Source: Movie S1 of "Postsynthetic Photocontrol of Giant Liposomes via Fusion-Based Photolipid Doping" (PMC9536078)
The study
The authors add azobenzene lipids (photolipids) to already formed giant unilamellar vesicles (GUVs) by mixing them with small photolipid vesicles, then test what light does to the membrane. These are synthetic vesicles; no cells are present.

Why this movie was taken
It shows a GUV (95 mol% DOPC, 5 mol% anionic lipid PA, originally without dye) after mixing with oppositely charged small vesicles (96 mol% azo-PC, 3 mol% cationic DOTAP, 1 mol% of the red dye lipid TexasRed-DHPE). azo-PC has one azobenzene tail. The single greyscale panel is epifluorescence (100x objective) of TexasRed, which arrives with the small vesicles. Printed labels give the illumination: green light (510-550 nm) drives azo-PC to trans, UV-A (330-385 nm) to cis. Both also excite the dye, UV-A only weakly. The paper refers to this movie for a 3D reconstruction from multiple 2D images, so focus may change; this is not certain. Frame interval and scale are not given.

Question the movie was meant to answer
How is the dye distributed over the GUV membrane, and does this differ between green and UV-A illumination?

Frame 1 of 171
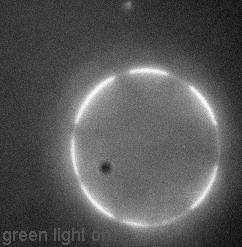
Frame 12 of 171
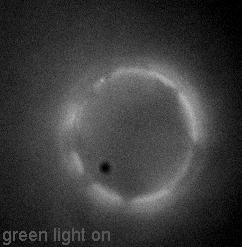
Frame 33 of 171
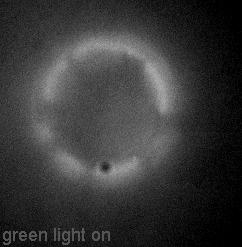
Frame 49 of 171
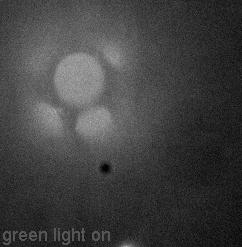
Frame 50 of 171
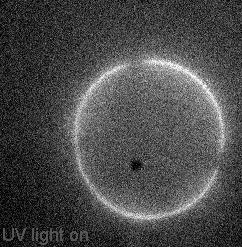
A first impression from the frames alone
Seven arcs become four as if neighbours joined in pairs, with surviving gaps at the same places. Seen: by eye, frame 75's four gaps (about 11-12, 9, 7 and 3-4 o'clock) lie close to four of frame 1's seven gaps. The upper-left arc has nearly the same place and length in 1, 39, 75 and 107. Each of the other three arcs in 75 spans roughly two neighbouring arcs of frame 1. Inference: three neighbour pairs joined and one domain stayed single during or around the first UV exposure. The vesicle would then have rotated little, and the change would be partly irreversible, a ratchet that green light does not undo. This goes beyond the notes, which left rotation open and favoured reversible coarsening. Caveat: at 111-112 the long upper arc resolves into two patches off the equator, so some 'joined' arcs may be neighbours that touch only in projection.

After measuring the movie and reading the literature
Fewer rim patches after one UV exposure
In one light-sensitive lipid bubble, seven bright patches around the widest circle before UV light became four after green light returned, but tests do not support the idea that neighbours joined in pairs while the gaps stayed put, and the cause is untested.

What would settle the cause is missing: this is one vesicle with one return to green, no times, no green-only control and no replicate azo-PC movie. Dust positions jump between segments, so clips were taken or cropped separately.

What is seen is a change in count. Dye-rich patches appear at the equator as bright arcs: seven in frames 1-3 and 37-39, four in 75, 76, 102 and 104. The radius hardly changes, so this is very probably one vesicle. The four-arc pattern holds through focus. The upper cap goes from a disc with about six neighbours to four patches. The lower cap speaks against a general fall: about four patches both before and after. The claim is therefore limited to the rim and upper cap.

The positional claim is weaker. All four later gaps lie within 1-9 degrees of an earlier gap, matched by about 0.6-1.7% of controls, and the upper-left arc keeps its place. But whole-rim correlation is only 0.35. The seven-arc pattern occupies a thin layer: between frames 5 and 7 its correlation with frame 1 drops from 0.94 to -0.11 with under 3 px loss of radius, because another row of patches lies just off the equator. Against frames 7-10 the gaps miss by 11-13 degrees; against 38-39 the match is no better than 11-17% of rotations. During UV, two of the four supposedly surviving gaps are absent. Pairwise joining with fixed gaps is therefore not established.

My own alternative, that patches from different rows merged, also fell short. Combining the two rows raises the fit to second green from 0.34 to 0.54-0.59, but rotating the off-equator row alone does as well in 2-20% of positions. The lobed upper-right arc in frames 110-111 could be unfinished merging, unfinished splitting or touching patches.

The likeliest account is that UV merged domains and green light re-divided them incompletely, at about 55%; coarsening with time, whatever the light, remains at about 25%. 'Ratchet' is untested.

The source paper already reports merging under UV and disassembly under green, with 8 +/- 2 trans and 3 +/- 1 cis domains pooled over two cycles, and shows polar views in Figure 3A. The supplementary figures opened give no azo-PC domain counts. PMC7115998 describes photo-induced domains growing by merger in planar bilayers. What is left is small: in one vesicle, the second green rim is coarser than the first. Matched z-stacks over several cycles, with a green-only control, would decide it.

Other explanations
1. Slow coarsening regardless of light during unknown elapsed time: about 25%. For: no times or green-only control; dust positions jump at 49/50, 74/75 and 132/133, so clips were taken or cropped separately. Against: arc number is the same at frames 1-3 and 37-39 in green light, a short and untimed span.
2. Strict pairwise rim joining with fixed gaps and little rotation (reader's model): about 10%. For: the three-gap-filling model gives r = 0.67 at zero lag (rotation rank 0.022) and 0.70 within 8 deg (rank about 0.003, window chosen afterwards); the upper-left arc matches. Against: 2 of 4 gaps absent in UV, slice dependence, upper-cap patches also lost.
3. Tilt or a different slice: about 7%. For: one small focus step changes the first-green pattern; the lower-cap count is unchanged. Against: four arcs persist through focus; the upper cap changes too.
4. Different vesicle: about 2%; radii agree and Figure 3A presents one GUV.
5. Bleaching or display scaling: about 1%; would change contrast rather than move sharp edges.

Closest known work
Nearest: PMC9536078 (opened; source) - same vesicle, UV merging and green disassembly, counts pooled over two cycles. Left as new: only that, in this one vesicle, the second green rim (and upper cap) has fewer patches than the first. PMC7115998 (opened, passages): PhoDAG-1 planar bilayers; domains grow predominantly by collision and merger and dissolve or shrink on back-switching; no before/after position comparison in the passages read. PMC10625111 (opened): azo-PC vesicles; the passage search for domain, phase separation and coarsening returned no match. PMC12414666 (not opened): photo-Gb3 in phase-separated pore-spanning membranes. A check surfaced no paper on positional memory of lipid domains. Coarsening by coalescence is established knowledge.

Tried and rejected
Zero-lag rim correlation as proof of no rotation: too weak. Gap coincidence: good for frames 1-4, fails for 7-10, weak for 38-39. Following gaps through UV: 2 of 4 present. Two-row union as proof of cross-row merging: not specific when the off-equator row alone is rotated (20%, 12%, 2%) or mirrored (20%, 11%, 2%); rotating only the equatorial row gives 2-4%. Union versus UV rim: r = 0.51, rank 0.039 at zero lag, higher (0.63) at 7 deg. Fall in patches on the lower cap: not seen. Automatic cap segmentation: fuses touching patches. Dust as a stage reference: jumps between clips. Other movies as replicates: different lipids.

